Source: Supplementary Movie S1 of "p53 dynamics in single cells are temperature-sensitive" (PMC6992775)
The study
The authors film human A549 lung carcinoma cells carrying fluorescent p53, held at set temperatures from 33 to 41 °C, with or without 10 Gy of X-rays to damage DNA, and measure nuclear p53 in many individual cells.

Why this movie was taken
It is one of ten movies in a temperature series; Movies S1 to S6 are cited together for 33, 35 and 37 °C. The caption and frames do not give this file's condition. From the order it is probably 33 °C, and perhaps the non-irradiated control, but both are unsure. Green is most likely p53 fused to mVenus, expressed from an added EF1A promoter (brighter means more p53). The H2B-mCerulean nuclear marker is not visible in the frames supplied. Single panel, widefield, 20x objective, one image every 15 min; 97 frames span about 24 h. Cells were kept at the test temperature for 14 h beforehand. No scale bar or clock.

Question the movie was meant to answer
How does the nuclear p53 level behave over time in individual cells under this condition, and how alike are the cells?

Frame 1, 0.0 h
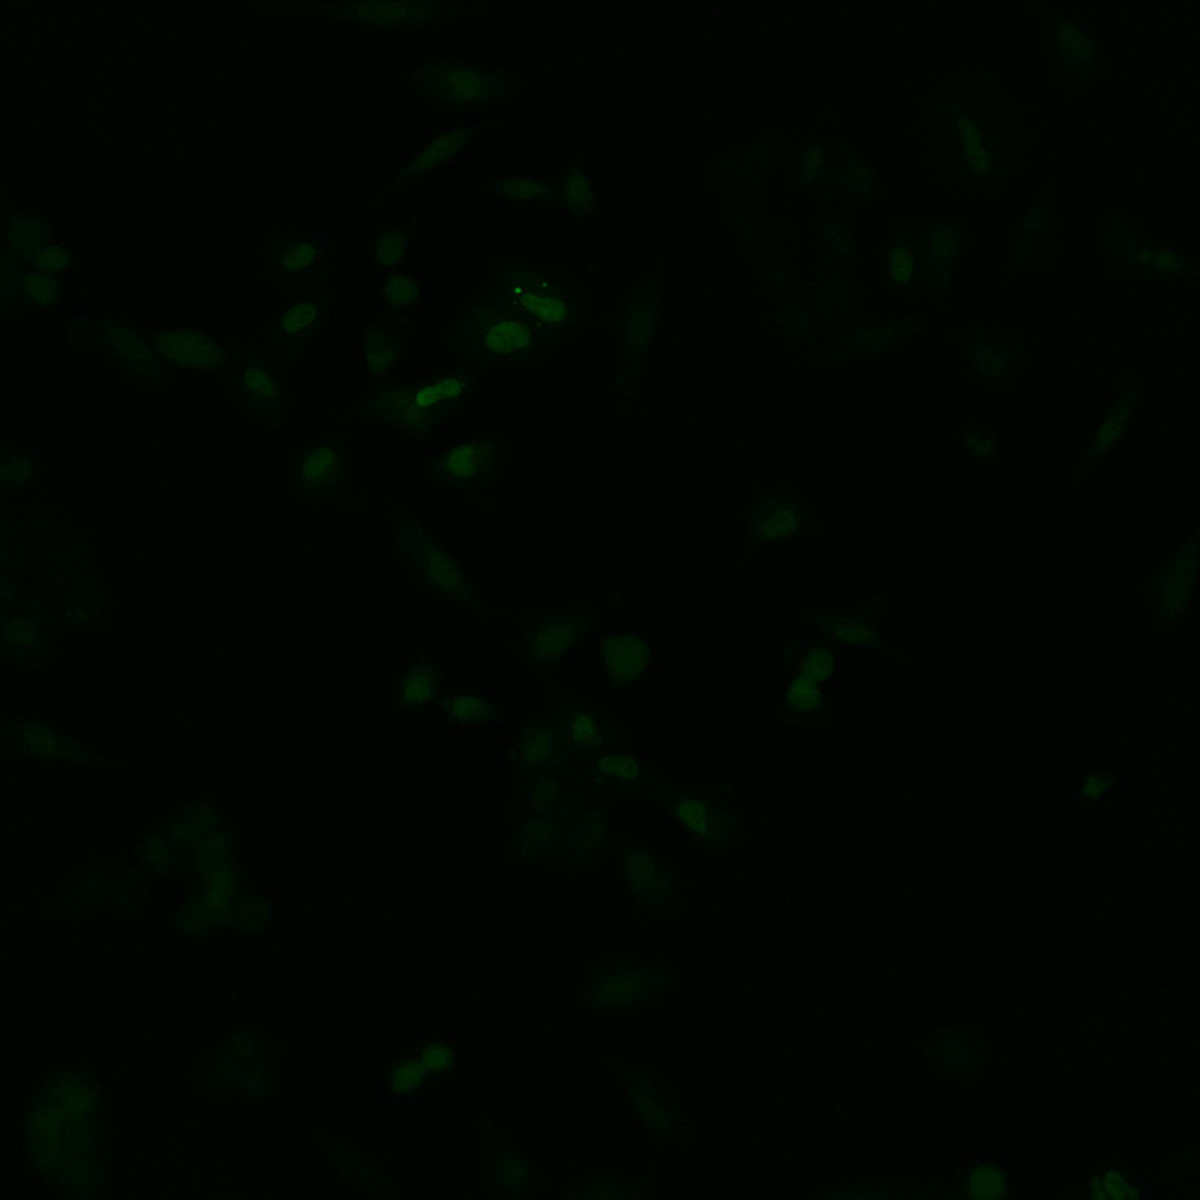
These A549 lung carcinoma cells keep wild-type p53 and also carry p53 most likely fused to mVenus and driven by the EF1A promoter. Because that promoter should run at a fairly steady rate, changes in nuclear signal should mainly report how fast p53 is destroyed. In unstressed cells MDM2, itself switched on by p53, ubiquitinates p53 and sends it to the proteasome, so the protein is short-lived. From other work, DNA breaks activate ATM, which blocks this destruction; p53 rises, induces MDM2 and falls again, giving pulses roughly 5 to 6 h apart at 37 °C. Temperature could alter every step of that loop, and the movie tests how p53 behaves after 14 h of adaptation.

At the start most cells hold little p53, consistent with active turnover. The protein is concentrated in many nuclei, where it acts on DNA, while other cells show only a faint, diffuse signal through the cell body. Cells already differ: a small cluster has clearly brighter nuclei, from spontaneous damage, a pulse or simply higher transgene expression. Bright specks beside one nucleus are probably aggregates or vesicles. Closely paired nuclei may be recent sisters. One frame cannot reveal pulsing, nor whether these cells were irradiated.

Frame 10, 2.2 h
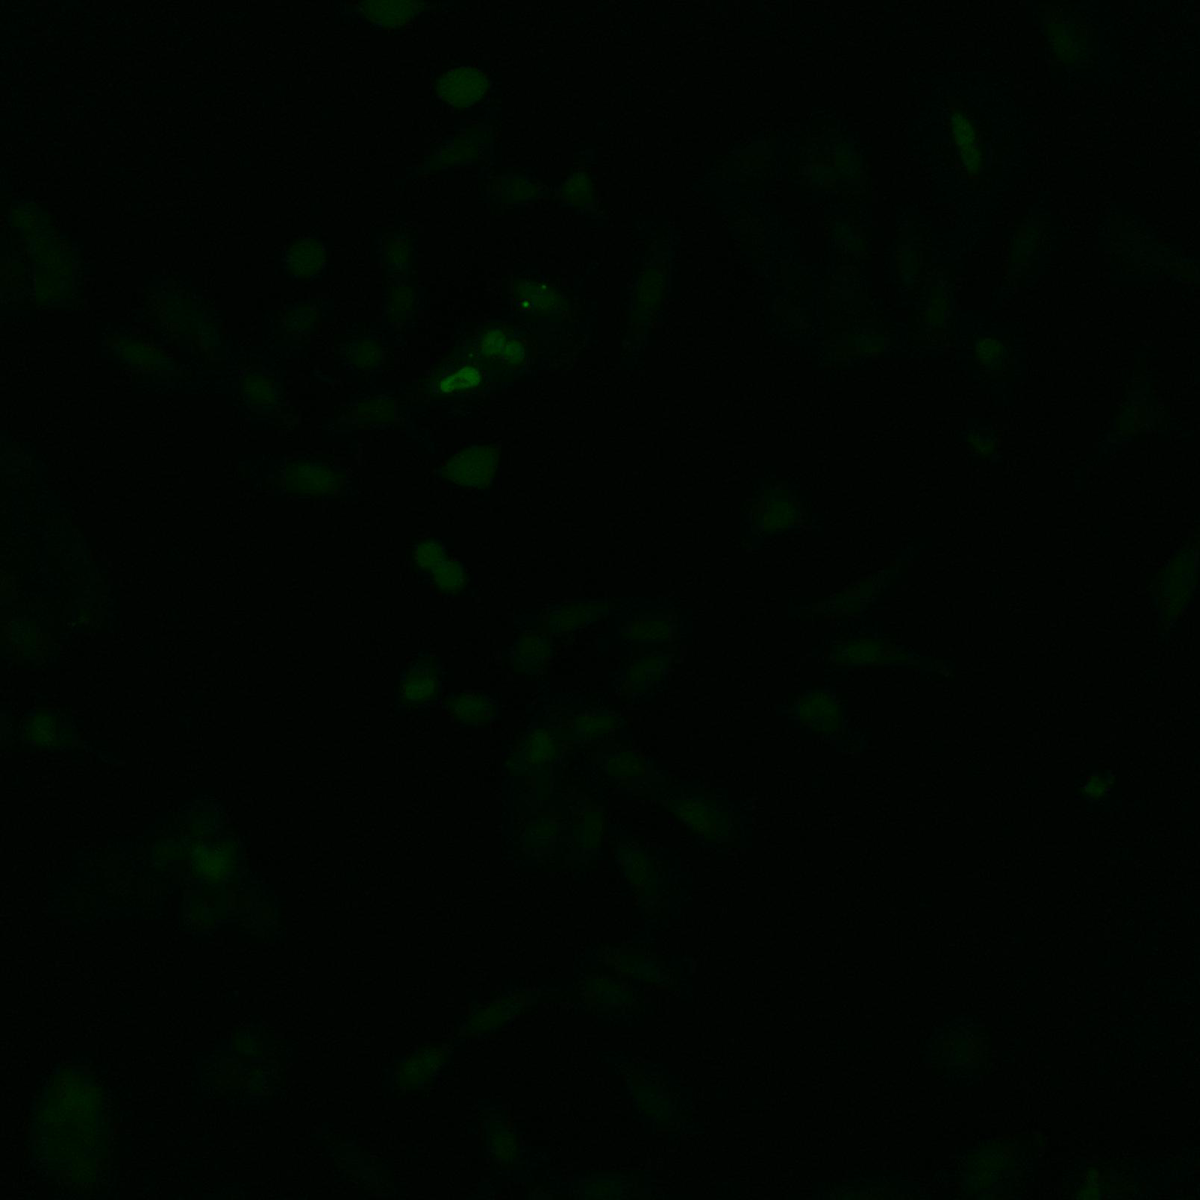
Many of these cells are cycling. Just below the bright cluster, a long flat cell rounds up by 2.0 h and has split into two daughters by 2.2 h; other cells nearby also round and divide, and the pair low in the field moves apart, supporting the earlier guess of recent sisters. In mitosis the nuclear envelope breaks down, so p53 spreads through the cell. These rounded cells probably look brighter because they are thicker, not because p53 has risen. Cells with working p53 usually stop entering mitosis soon after 10 Gy, so these divisions favour the non-irradiated control without proving it.

The p53 level changes independently between cells. The nucleus beside the specks fades steadily, while the specks persist, suggesting they hold protein that turns over slowly. Its neighbour becomes two-lobed and dimmer without rounding, so this is probably nuclear lobing, not division. A third stays bright, and a distant elongated nucleus brightens, which bleaching cannot explain. No shared rise appears.

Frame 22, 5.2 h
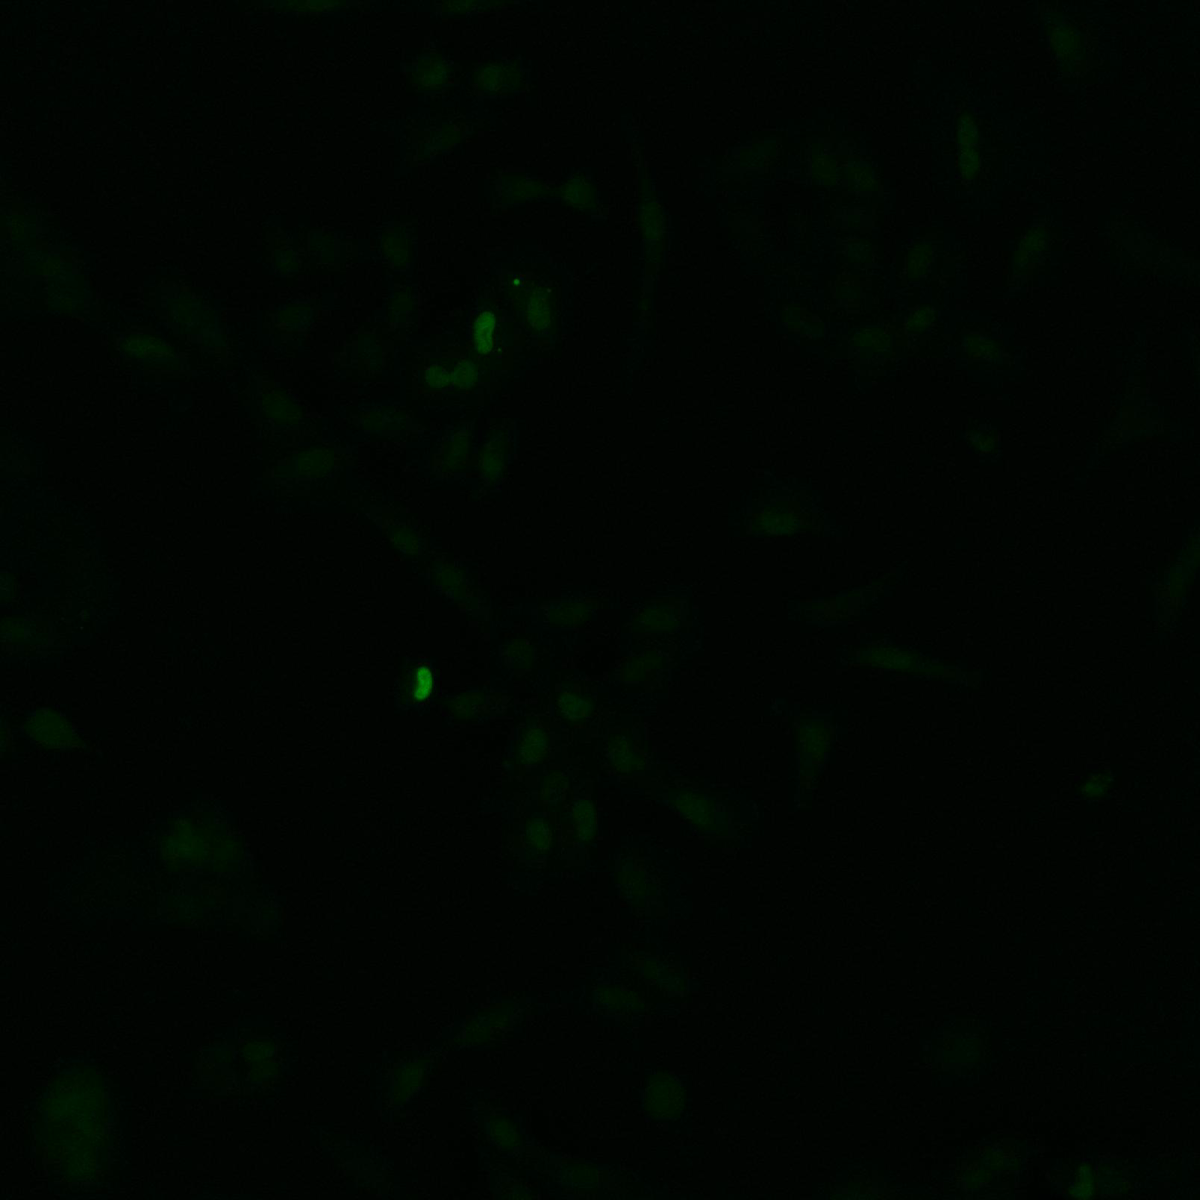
One cell is now accumulating p53 on its own. A nucleus below the divided cells climbs steadily from dim at 2.2 h to the brightest in the field by 5.2 h, while its close neighbour stays low. The cell does not round up, so mitosis cannot explain this; probably p53 destruction has slowed, perhaps after spontaneous DNA damage. Nuclear compaction could add to the brightness, and only a later fall would make this a pulse. The distant elongated nucleus has dimmed after its earlier rise, again out of step with the others.

Cycling continues: two rounded cells each split by 2.8 h, and all the daughters dim as they spread, supporting cell thickness as the reason rounded cells looked bright. In the cluster, the bright nucleus keeps its high p53 while bending and moving past the two-lobed one. The latter's lobes are now drawn apart but still seem joined, which fits lobing, although a binucleate cell remains possible.

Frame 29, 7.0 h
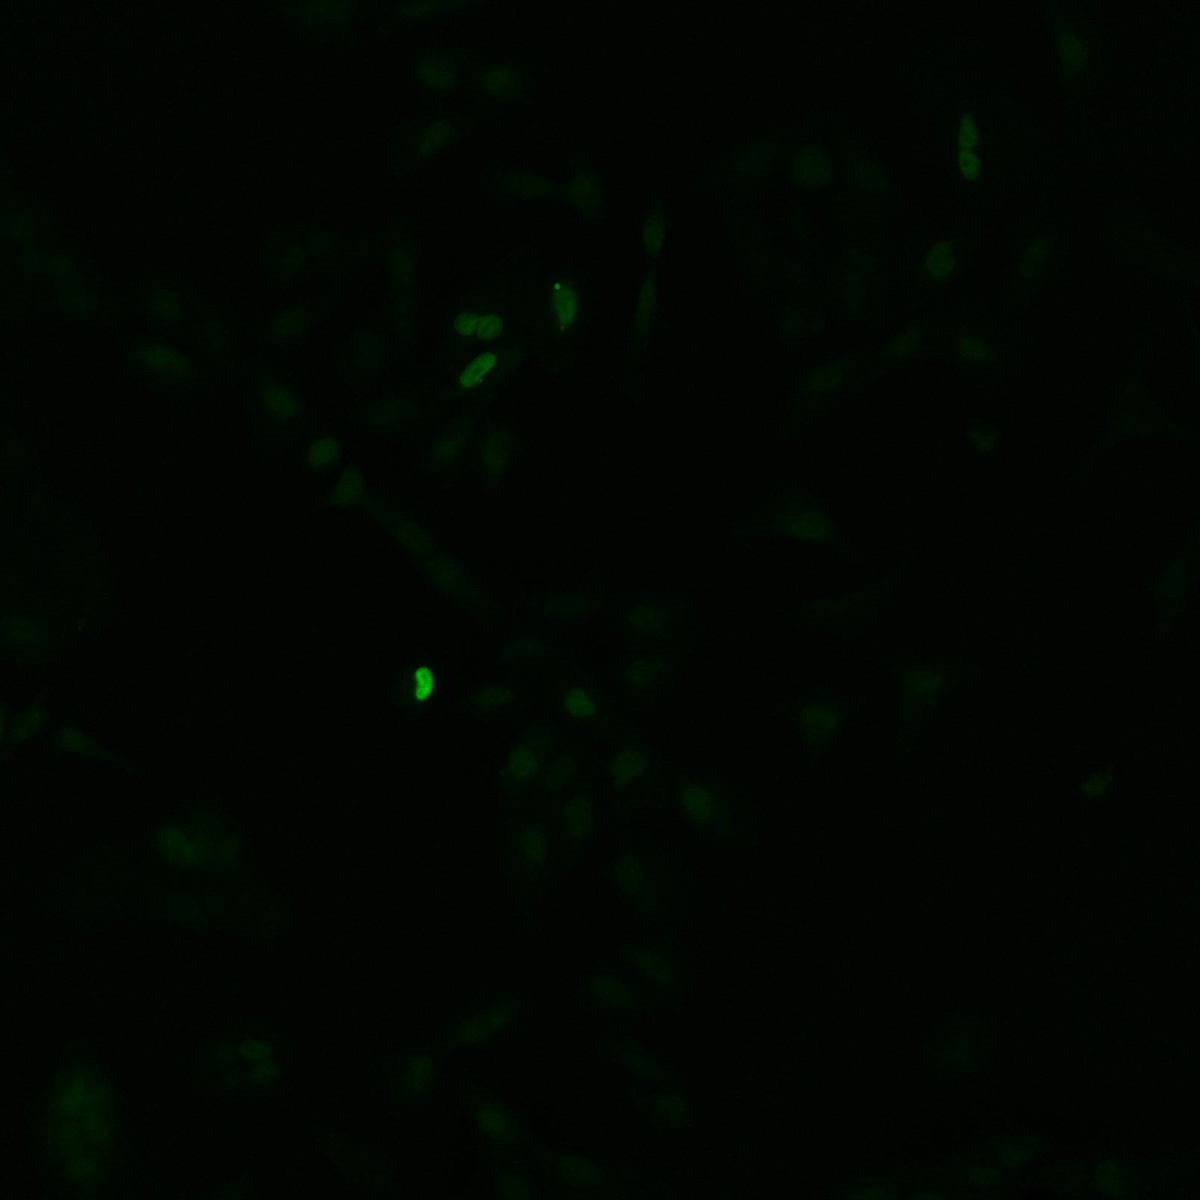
P53 is rising again in two cells where it had fallen, and still climbing in the brightest one. The nucleus beside the specks roughly doubles its p53 between 5.5 and 7.0 h, with the specks alongside, while its area hardly changes. The distant elongated nucleus, now pinched in the middle, also doubles, peaking near 6.8-7.0 h; its first peak came near 1.8 h. Because its area barely changes, compaction cannot explain this, and a second peak 5 h after the first is what the p53-MDM2 loop would produce. The brightest cell gains more than half again in this interval with no fall, so its destruction probably remains slow. The two-lobed nucleus also brightens, by about three quarters. The cluster's bright nucleus shows a dark interior patch, probably a nucleolus or fold.

Low-p53 cells keep dividing: the long thin cell beside the cluster rounds by 6.5 h and splits by 6.8 h, and another, below and to the far side of the cluster, splits by 7.0 h. High p53 in a few cells therefore coexists with continued cycling among their neighbours, again favouring the non-irradiated control.

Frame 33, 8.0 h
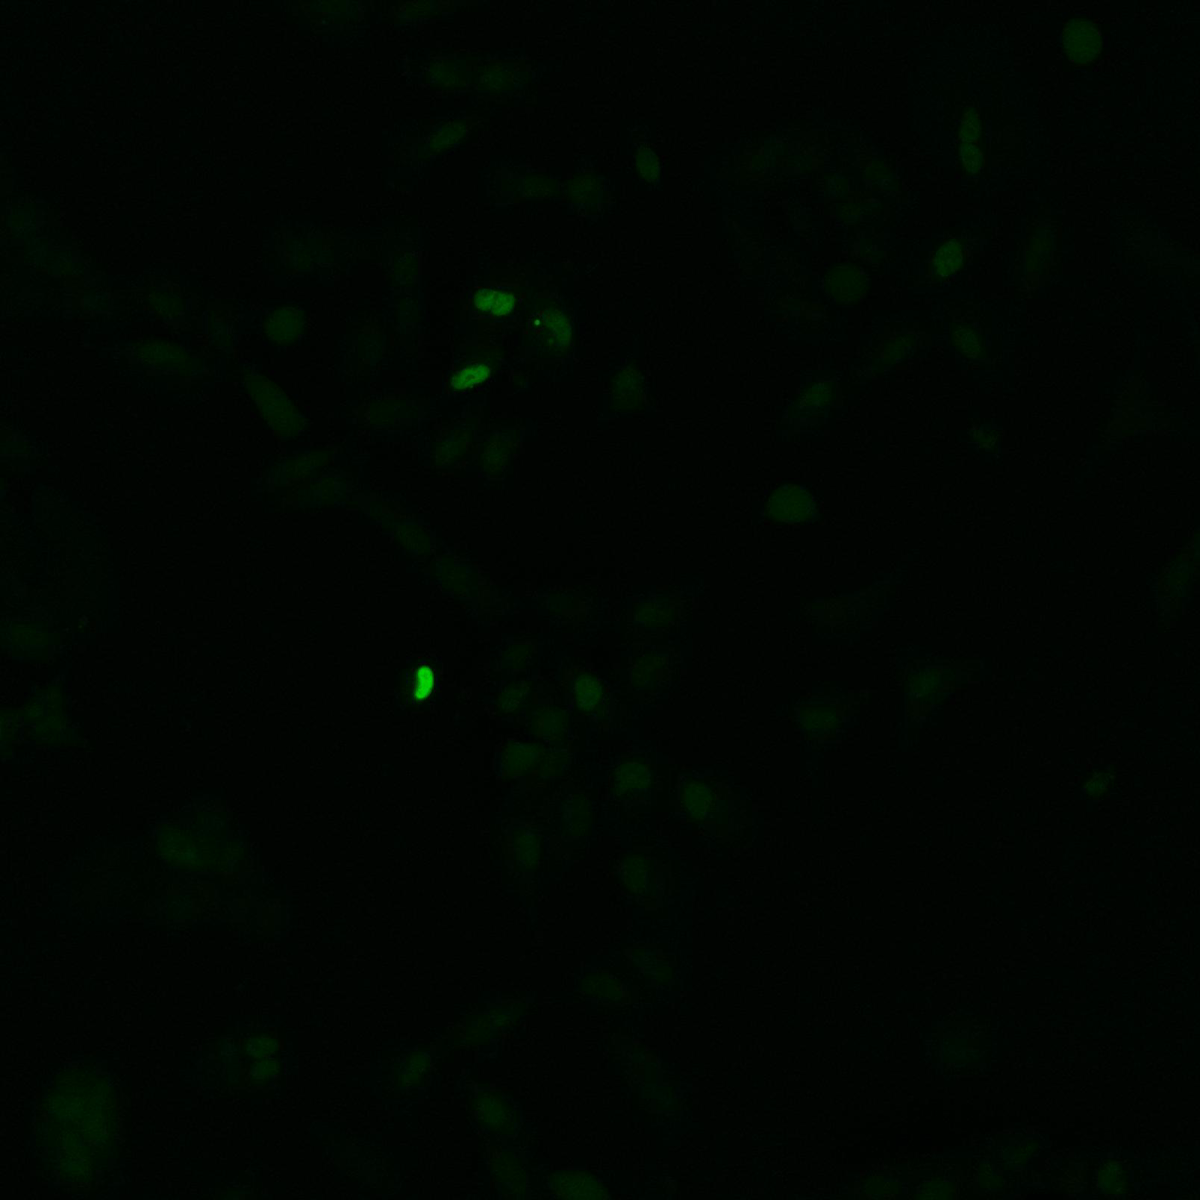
P53 falls together in the speck-bearing and distant pinched nuclei while it keeps climbing elsewhere. The speck-bearing nucleus loses about a third of its signal between 7.5 and 8.0 h as it changes shape and the main speck moves away from its edge. The pinched nucleus drops by about 40% over the hour at nearly the same area. Resumed destruction fits both falls, since unstressed p53 can disappear within an hour, so each cell has now shown a rise and a fall as a pulse would; reshaping may still contribute in the first. The brightest nucleus climbs until about 7.8 h and then reaches the brightest level the image can show, so further gains would be hidden. The two-lobed nucleus draws its lobes back together, favouring one lobed nucleus, and brightens by more than half; its smaller area can explain only part of that gain.

Low-p53 cells keep cycling. One below the cluster rounds by 7.5 h and splits between 7.8 and 8.0 h; others appear to be rounding, probably entering mitosis. The long thin cell's daughters crawl apart, and the other recent pair flattens and dims.

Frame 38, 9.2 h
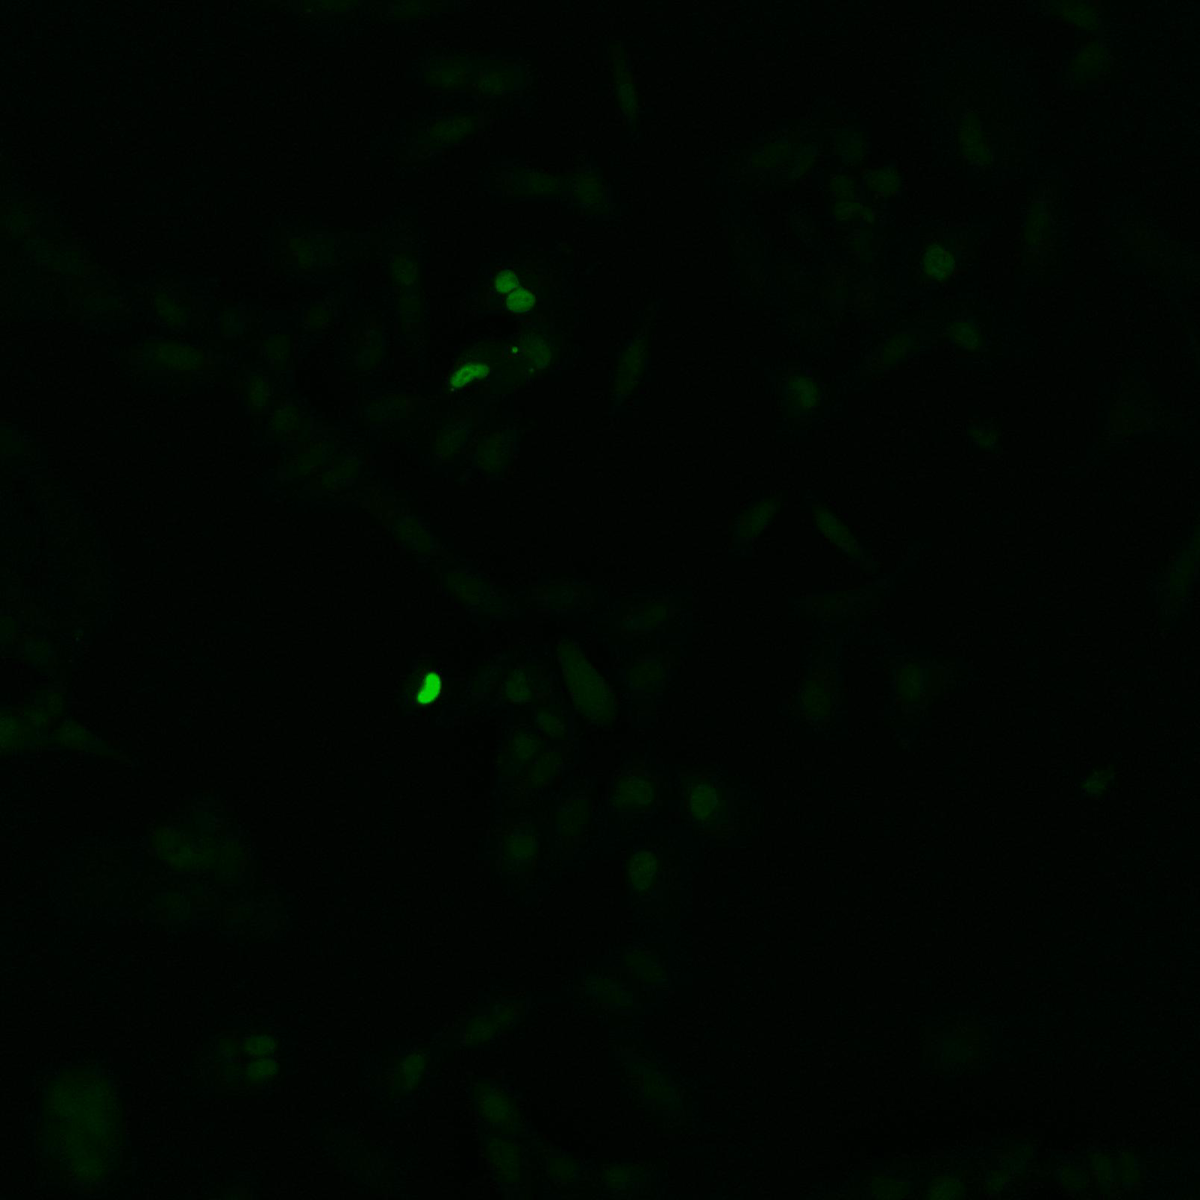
P53 completes its fall in two cells while the highest cells keep theirs. The distant pinched nucleus reaches a trough near 9.2 h, holding about a third of the p53 it had at 7.0 h, without rounding or dividing. Its area is almost unchanged, so spreading cannot explain the loss; p53 is probably being degraded faster than it is replaced, as in the falling phase of a pulse. The speck-bearing nucleus dims further, while its main speck persists. The brightest nucleus stays at the image's ceiling, so only a large fall could be seen. The two-lobed nucleus separates into two smooth, touching bodies by 8.5 h and keeps its recent gain. My preference for a single lobed nucleus now looks doubtful; a binucleate cell is at least as likely.

Division is frequent among low-p53 cells: several split between 8.2 and 8.5 h, and one pair, well to the side of the cluster, spreads into thin, dim daughters within about 15 min more. Beside the brightest cell's dim neighbours, another loses its distinct nucleus as p53 fills an elongated cell body by 9.2 h, probably because its nuclear envelope has broken down for mitosis.

